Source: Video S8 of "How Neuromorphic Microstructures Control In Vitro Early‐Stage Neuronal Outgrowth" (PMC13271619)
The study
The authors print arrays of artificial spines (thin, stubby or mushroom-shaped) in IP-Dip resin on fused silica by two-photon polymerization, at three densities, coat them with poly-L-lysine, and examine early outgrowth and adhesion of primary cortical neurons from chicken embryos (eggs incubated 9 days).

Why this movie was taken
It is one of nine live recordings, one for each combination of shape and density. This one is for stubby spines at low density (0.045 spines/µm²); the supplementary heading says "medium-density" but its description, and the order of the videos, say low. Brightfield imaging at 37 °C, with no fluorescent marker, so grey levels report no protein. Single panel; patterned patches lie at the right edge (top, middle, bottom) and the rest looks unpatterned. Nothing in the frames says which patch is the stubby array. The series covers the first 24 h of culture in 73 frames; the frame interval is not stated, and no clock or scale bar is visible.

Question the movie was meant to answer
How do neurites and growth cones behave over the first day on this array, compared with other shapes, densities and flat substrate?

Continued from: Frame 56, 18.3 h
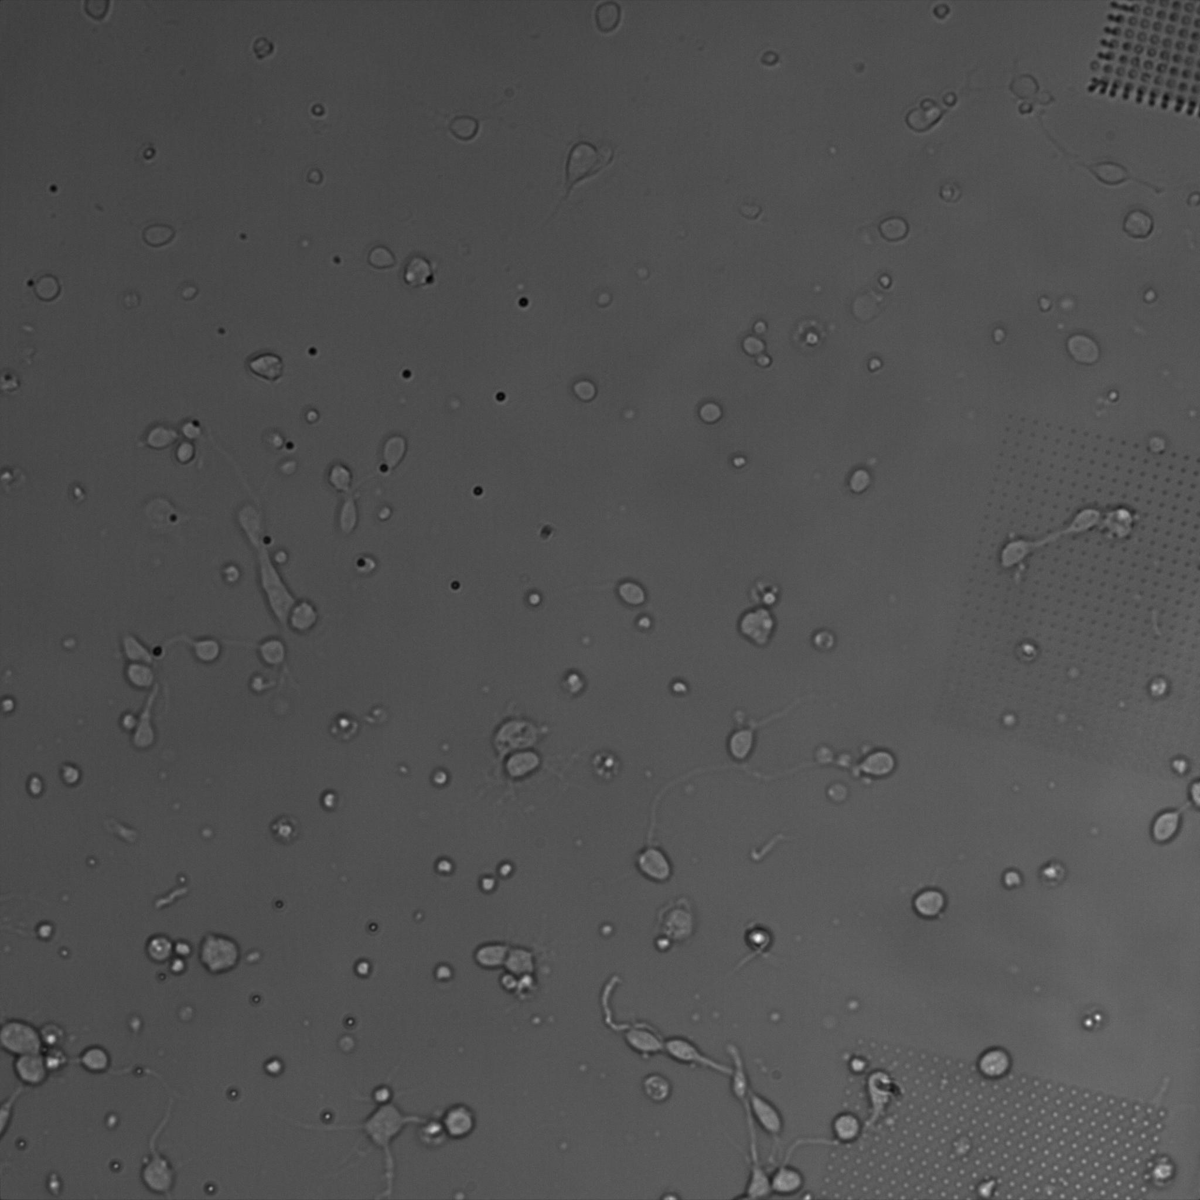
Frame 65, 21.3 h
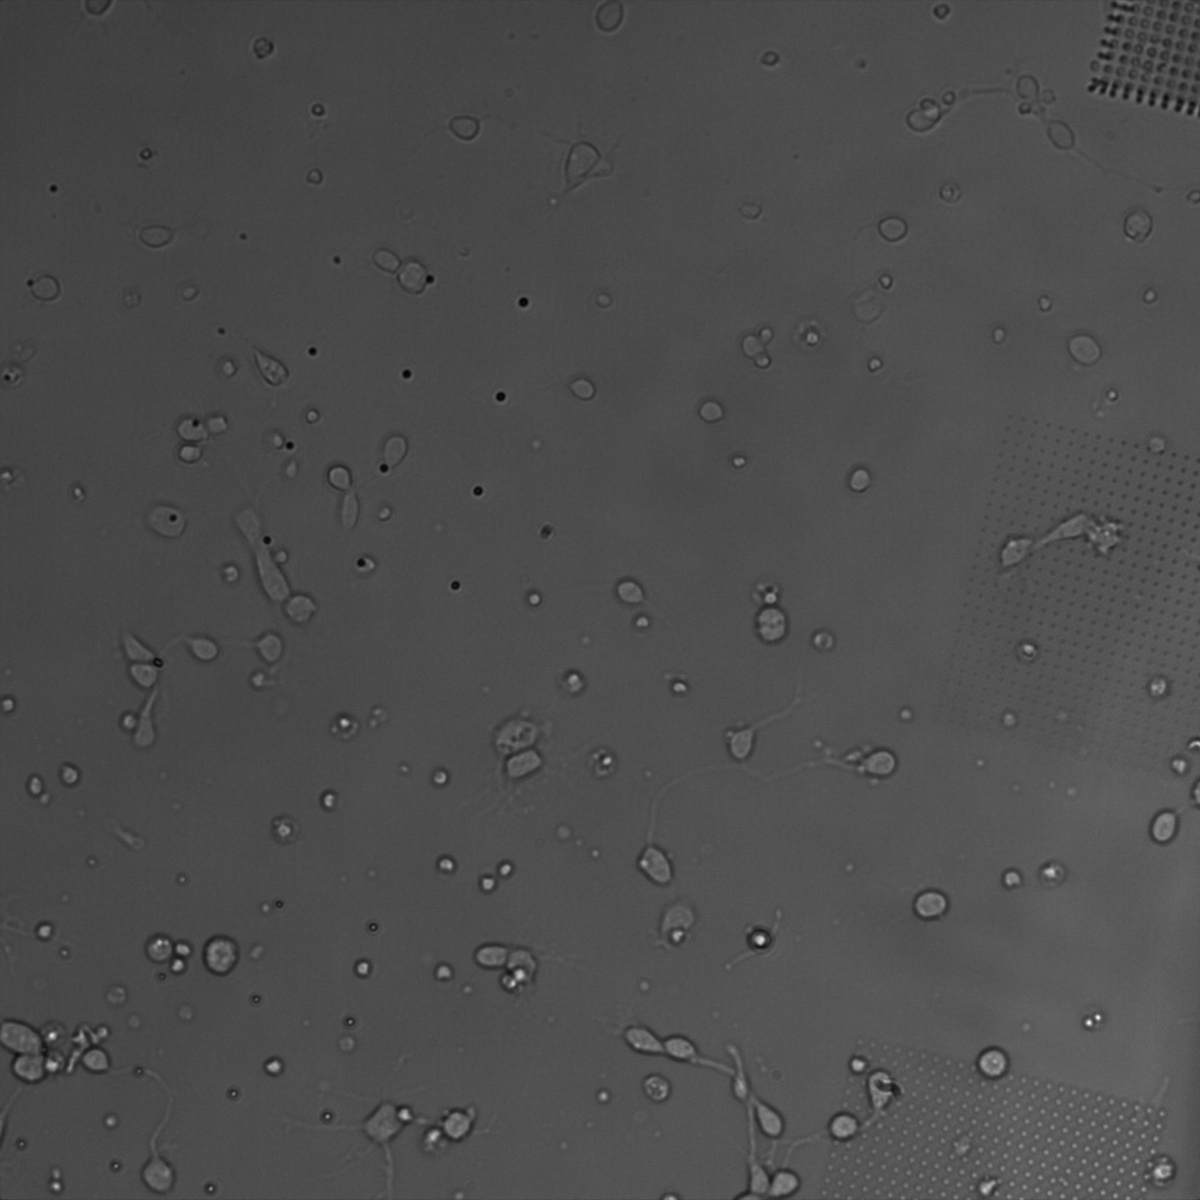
Several neurons are translocating their somata along established neurites while others keep sprouting. Near the upper patch, the oval neuron moves about two soma diameters along its link toward the rounded neuron, leaving a process behind. This resembles soma translocation, in which tension along the leading process and actomyosin contraction move the cell body in other migrating neurons (PMC7490296). That neuron's process to the cell pair thickens, so the pull may pass along a chain of three.

On the middle patch, the nearer soma now starts to move, by about half a soma diameter toward the contacted cell, while its knobbly partner turns spiky and star-shaped by 21.3 h. That could be renewed protrusion or damage, so viability and spine guidance remain unproven.

Among the sparse dots, the multipolar neuron's soma comes to lie against the former round cell and stops, clear of its old base. The teardrop neuron reaches its neighbours and sits over one dot. The thin neurite between these two groups loses its far end and shortens to a faint fork. The displaced dark dot lodges at the cell pair's junction. An oval far-left cell gains fine processes at both ends, and the large oval cell, which had rounded and blebbed, becomes a spindle with one process. The lower central strand persists. The lower pair's hook is gone by 18.7 h, supporting debris.

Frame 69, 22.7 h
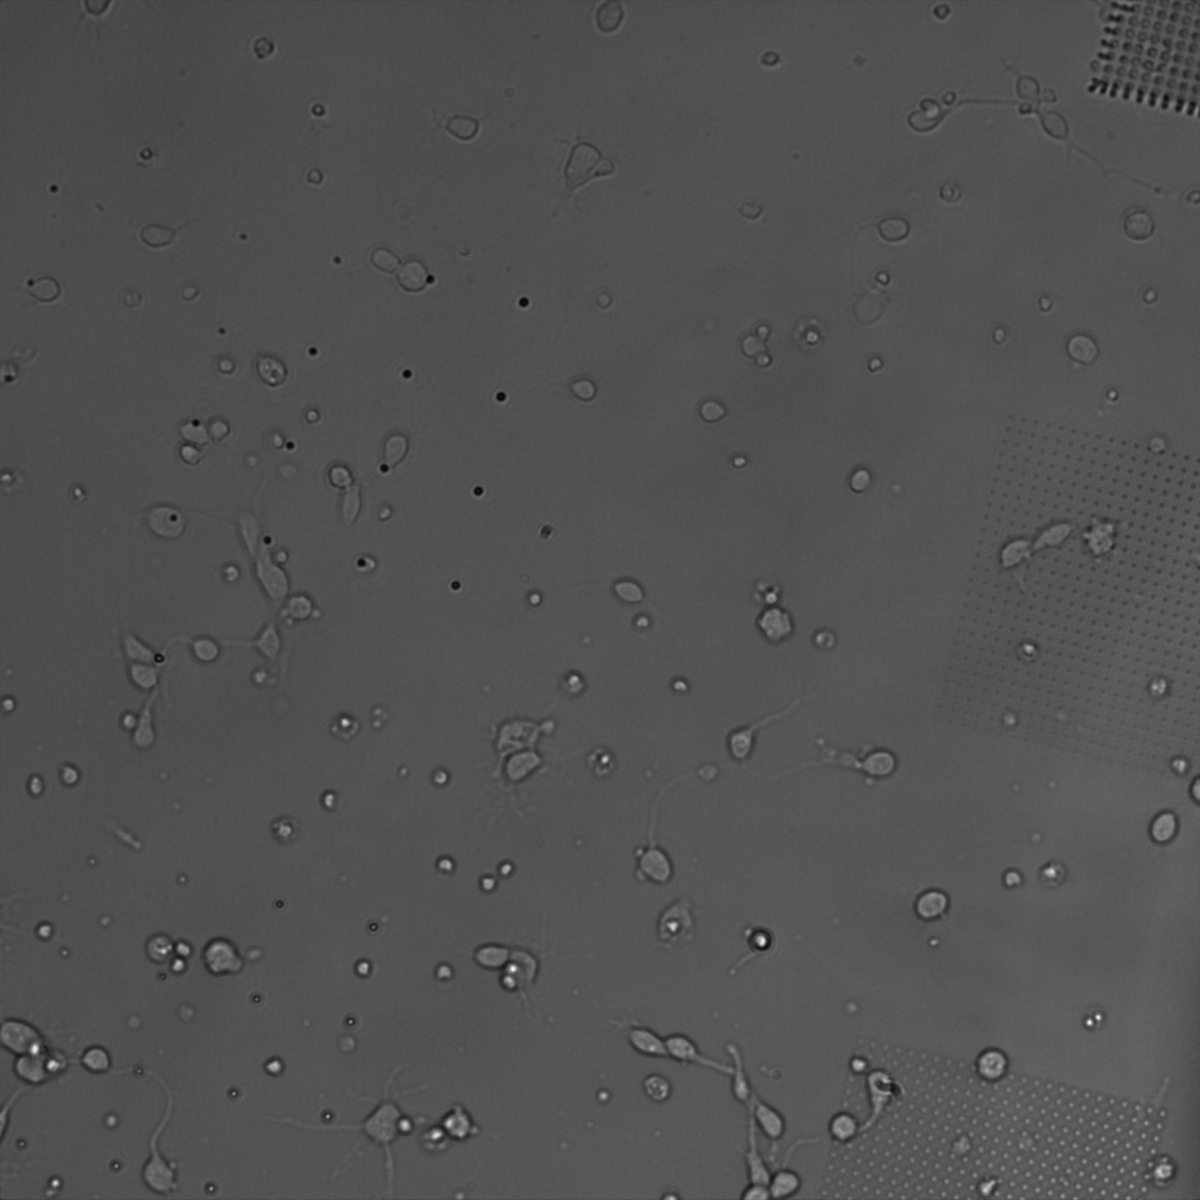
Neurons are still pulling their somata along adhesive links, and cells that lack such links mostly cycle their cortex. On the middle patch, the nearer soma moves about half a soma diameter toward the contacted cell. It ends almost against that cell and apart from its former partner, which fits traction or actomyosin pulling. The partner rounds, becomes lobed, then spiky again, so repeated blebbing is likelier than terminal damage, though its viability is uncertain. Near the upper patch, the translocating neuron closes further on its neighbour, its trailing process still extended.

Among the sparse dots, the large cluster's rightmost oval cell becomes angular and links to the knobbly cell above while keeping its long link to the opposite neighbour, and the elongated cell there regrows a fine process. A tapered neuron farther up rounds and loses its process, and a small bipolar cell keeps only one of its two.

The lower central strand shows a gap beside a newly appeared round body at 22.7 h. A settling particle or a retraction swelling could explain this; a break is unproven. None of this demonstrates spine guidance.

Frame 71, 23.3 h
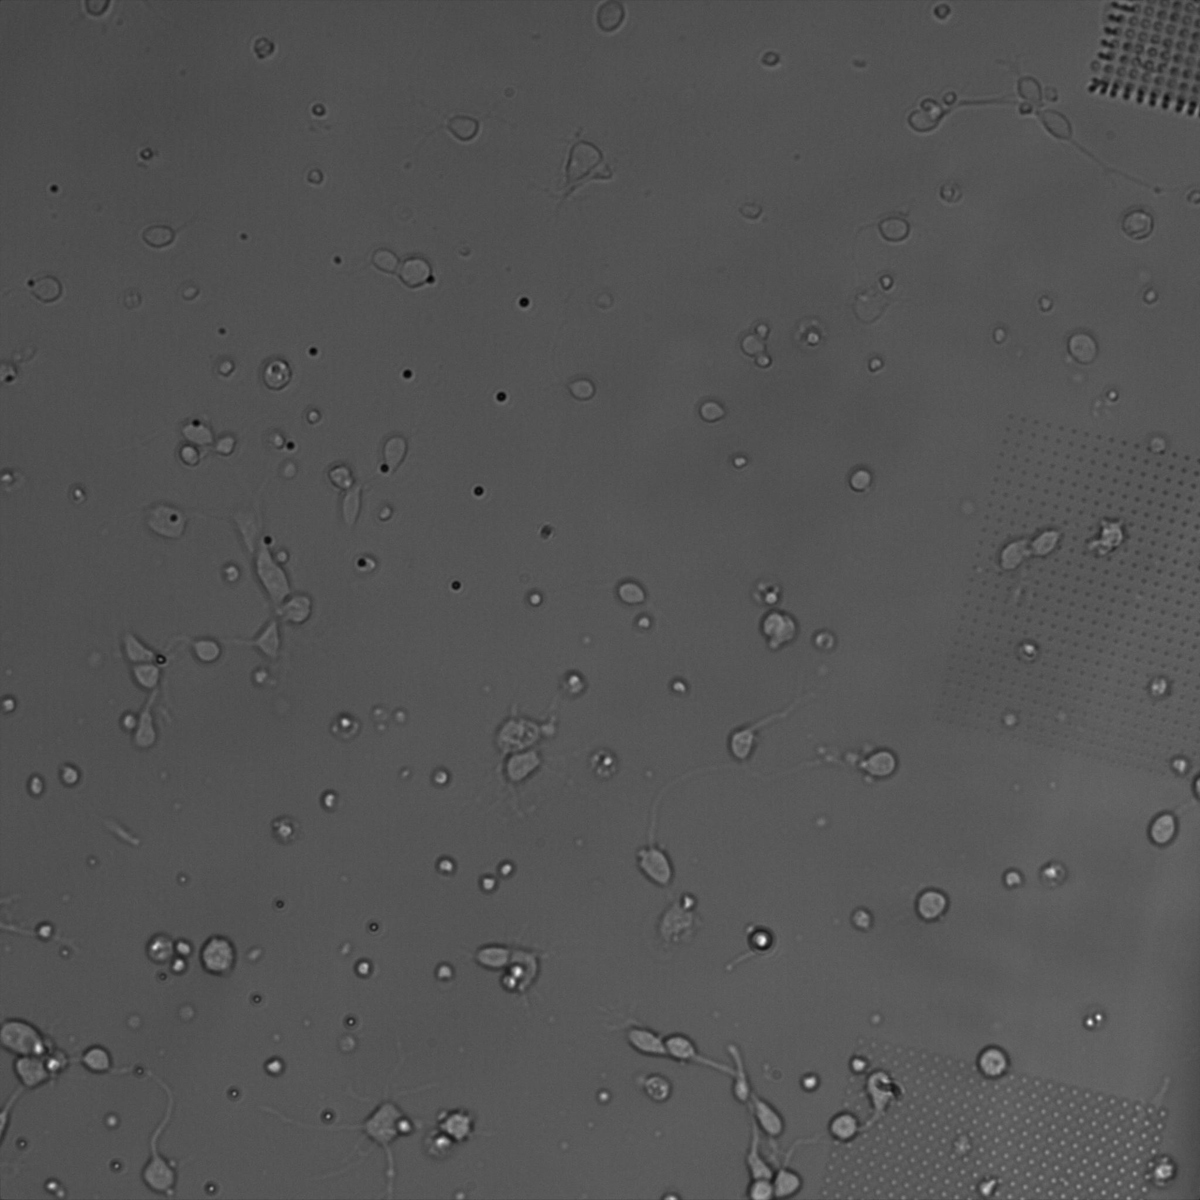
The neurons keep closing up along adhesive links while free cells still probe. On the middle patch, the nearer soma moves the last fraction of a diameter, becomes rounder and now abuts the contacted cell, consistent with continued traction or actomyosin pulling along the link. Their former partner goes from a spiky star to a jagged, irregular body; protrusion and damage cannot be separated, and no spine guidance is shown. The translocating neuron near the upper patch hardly moves, so its advance has slowed or paused.

On flat substrate, the round body beside the central strand is gone by 23.0 h and the strand is traceable again, so that gap was probably a passing particle, not a break. An oval neuron lengthens several fine processes on both sides, and an oval cell below the middle patch shows a first short one. Two other ovals lose sight of theirs, through retraction or faintness.

A knobbly cell at lower left turns angular, then smooth and round, suggesting reversible blebbing.

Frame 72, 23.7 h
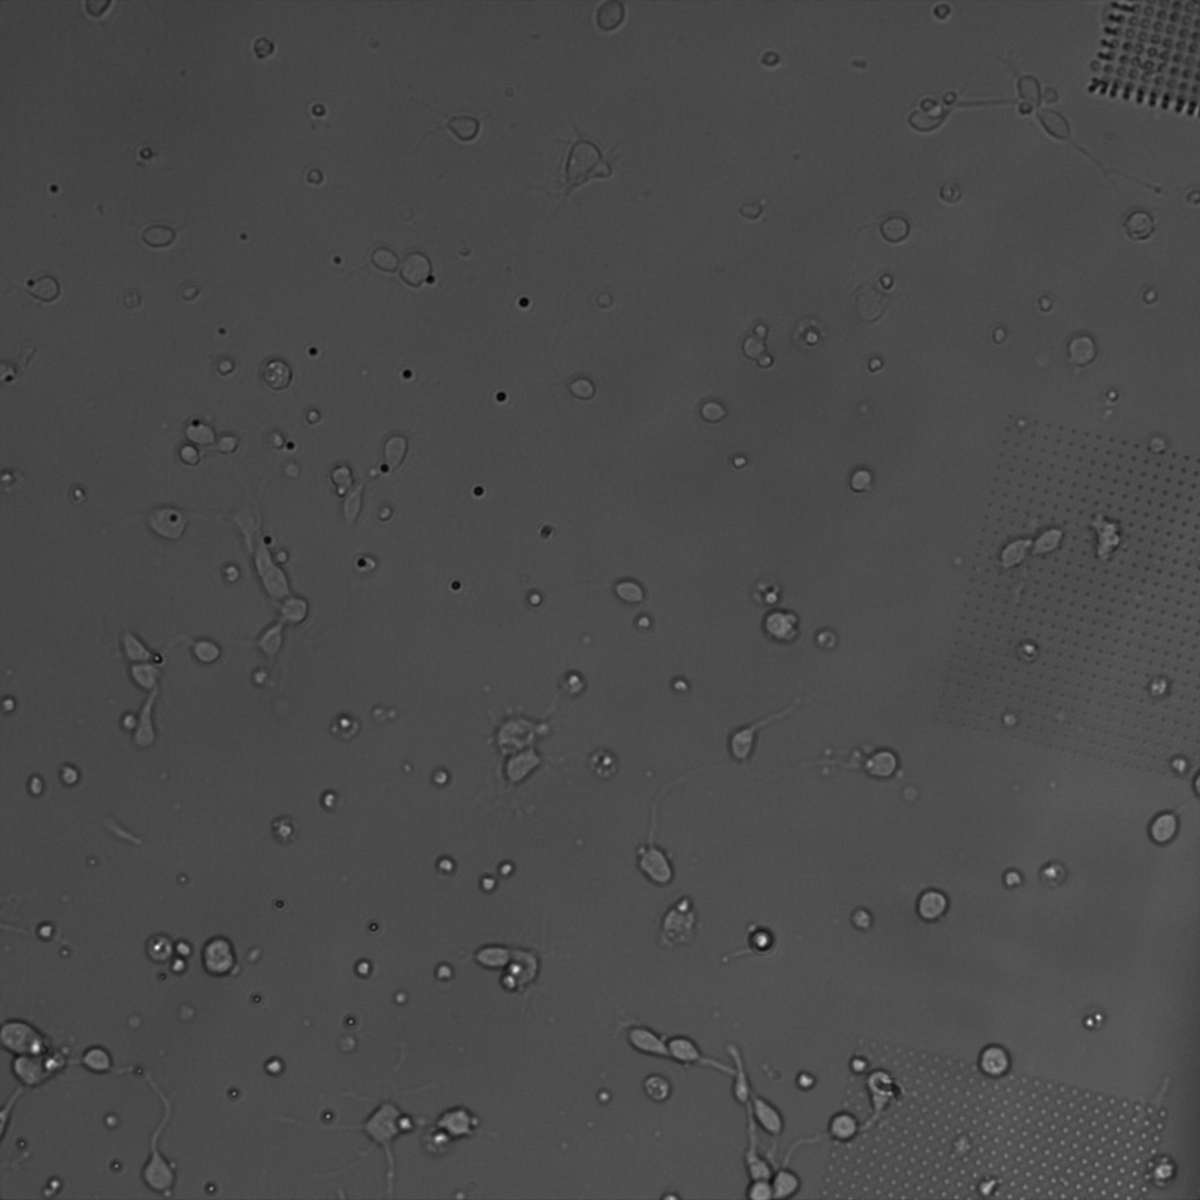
The neurons are redistributing protrusion rather than adding net length, while some somata still close up on their partners. In the large cluster, the triangular cell narrows and moves a fraction of a diameter toward the neighbour it was linked to, as traction or actomyosin pulling could produce. The paired somata on the middle patch stay joined and look slightly more tapered at their junction. Their former partner draws in its jagged projections and becomes a narrower, irregular body, so damage and remodelling remain unresolved.

On flat substrate, one cell of the touching pair above the joined strand sends a fine process sideways, while an oval neuron among the upper free cells loses sight of its right-hand processes and keeps those opposite. My earlier lengthening on both sides was therefore not stable, unless those tips became too faint to see.

The large round cell left of the middle patch loses its lower bulge, probably through bleb retraction. The central strand persists and the translocating neuron remains paused; none of this shows spine guidance.

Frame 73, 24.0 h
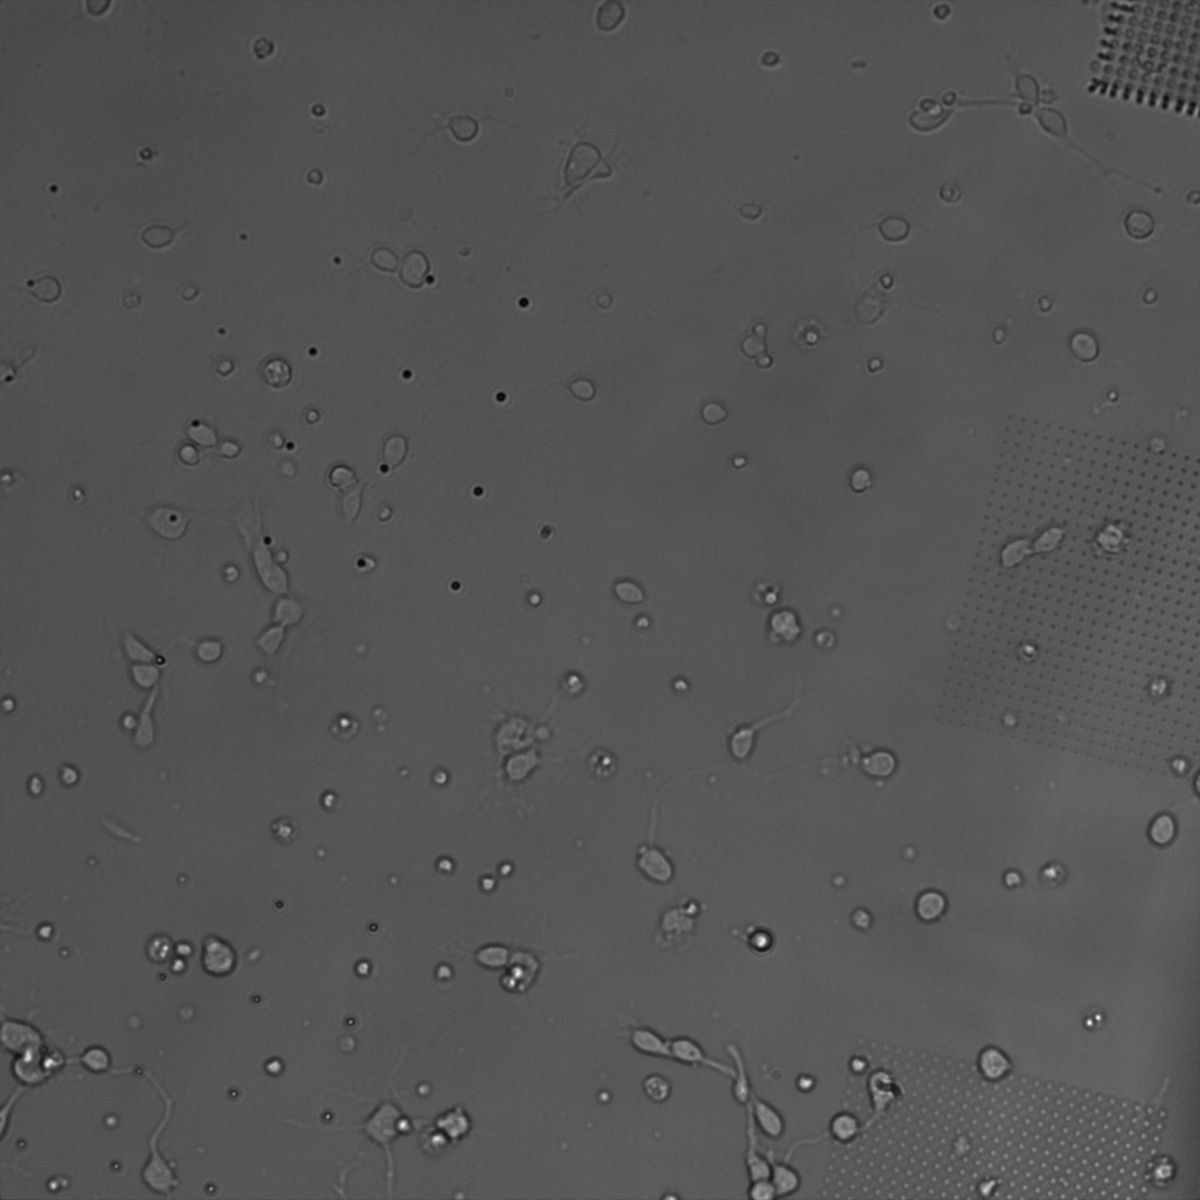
The neurons end the first day still trading some contacts for others. In the large cluster, the triangular cell loses its visible link to the round neighbour opposite and now abuts the knobbly cell it was approaching, while that neighbour rounds up. The pull toward one partner may have broken the attachment to the other. An oval neuron among the upper free cells extends a long, fine process, the touching pair above the joined strand lengthens its sideward process, and a faint neuron below the upper patch now shows fine processes on one side. A small round body loses most of its thin tail, by retraction or detachment.

Cortical activity remains reversible in several cells: two knobbly ones smooth out, while the large round cell left of the middle patch becomes lobed again. The granular oval cell below the central neurons looks fainter and more diffuse, probably losing integrity.

On the middle patch, the two abutting somata hold their contact, and their former partner rounds into a scalloped body, favouring renewed blebbing over collapse. The lower central strand persists but is faint near the right-hand neuron. Cells can attach, extend neurites and move on that dense array, but too few do so to show spine guidance.

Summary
The embryonic chick neurons rebuild shape lost in dissociation by probing, adhering and pulling. In neurons generally, actin-driven protrusions survive if adhesions hold and microtubules enter. At 0.0 h most somata are round with few processes. By 3–6 h neurites extend and retract repeatedly, and a few meet other cells. One central neuron joins two others through two branches, by 3.7 h and 4.7 h. The first strand becomes beaded and is gone by 17.7 h; the second, though faint at the end, stays traceable to 24.0 h.

On the middle dense patch, two neurons connect by 5.3 h and abut by 6.3 h. One neurite of the pair reaches a third cell by 12.7 h and thickens, but the soma starts to move only after about 19 h, abutting that cell by 23.3 h and leaving its former partner behind. The multipolar neuron's soma climbs its own thickened neurite (15.3–19.7 h), a teardrop neuron closes over two soma diameters on its neighbours (14.3–19.7 h), and a neuron near the upper patch follows its process (18.3–22.7 h). Traction or actomyosin contraction probably drives these moves. Some cells collapse, while others change surface reversibly, probably by blebbing.

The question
The movie answers this partly for behaviour and not for comparison. The dense patches match the pitch seen in the paper's high-density movies, whereas its low-density thin and mushroom movies show only lattices of dots about three soma diameters apart. Such lattices run among the cells far from the patches here, so the low-density stubby array is probably one of them, though which is not labelled. The stated density would put spines much closer, so this needs the authors' layout. Among those dots, neurons probe, retract, link and translocate, as they do on blank substrate and the dense patch. Most of their surface is flat, so the spines could act only at isolated points. Some cells rest against dots, but enduring neurites mostly end on other cells. Contact and tension explain their course at least as well as spines. Spine–growth-cone contact is unresolved. Deciding it needs identified arrays, many tracked growth cones, and matched flat and other-shape recordings.

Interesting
1. Somata repeatedly wait, then move along a thickened neurite. On the middle patch the soma stays still from 14.3 to about 19 h, then covers about one and a half diameters by 23.3 h. I am sure of the movement, not its motor. In other migrating neurons, leading-process tension and myosin II contribute to moving the soma (PMC7490296). Cutting a link by laser, or inhibiting myosin II, should stop the approach if tension drives it.

2. One dark dot on the sparse lattice leaves its place after 17.7 h and lodges at a cell pair's junction by 19.0 h, while other dots stay fixed. Neurites may have pulled a loosened spine, which would show real grip on a low-density structure. One event cannot exclude a loose particle. Fluorescent resin and traction measurement would test it.

3. Within one central neuron, one contacting branch is lost after about 13 h while its sister lasts the day, and the multipolar neuron repeatedly loses free-ended extensions at 4–6 h. Contact may favour stabilisation but does not guarantee it, and thin tips can be invisible, so confidence is moderate. Imaging actin and EB3 while blocking N-cadherin, and comparing contacting with free neurites, would test it.

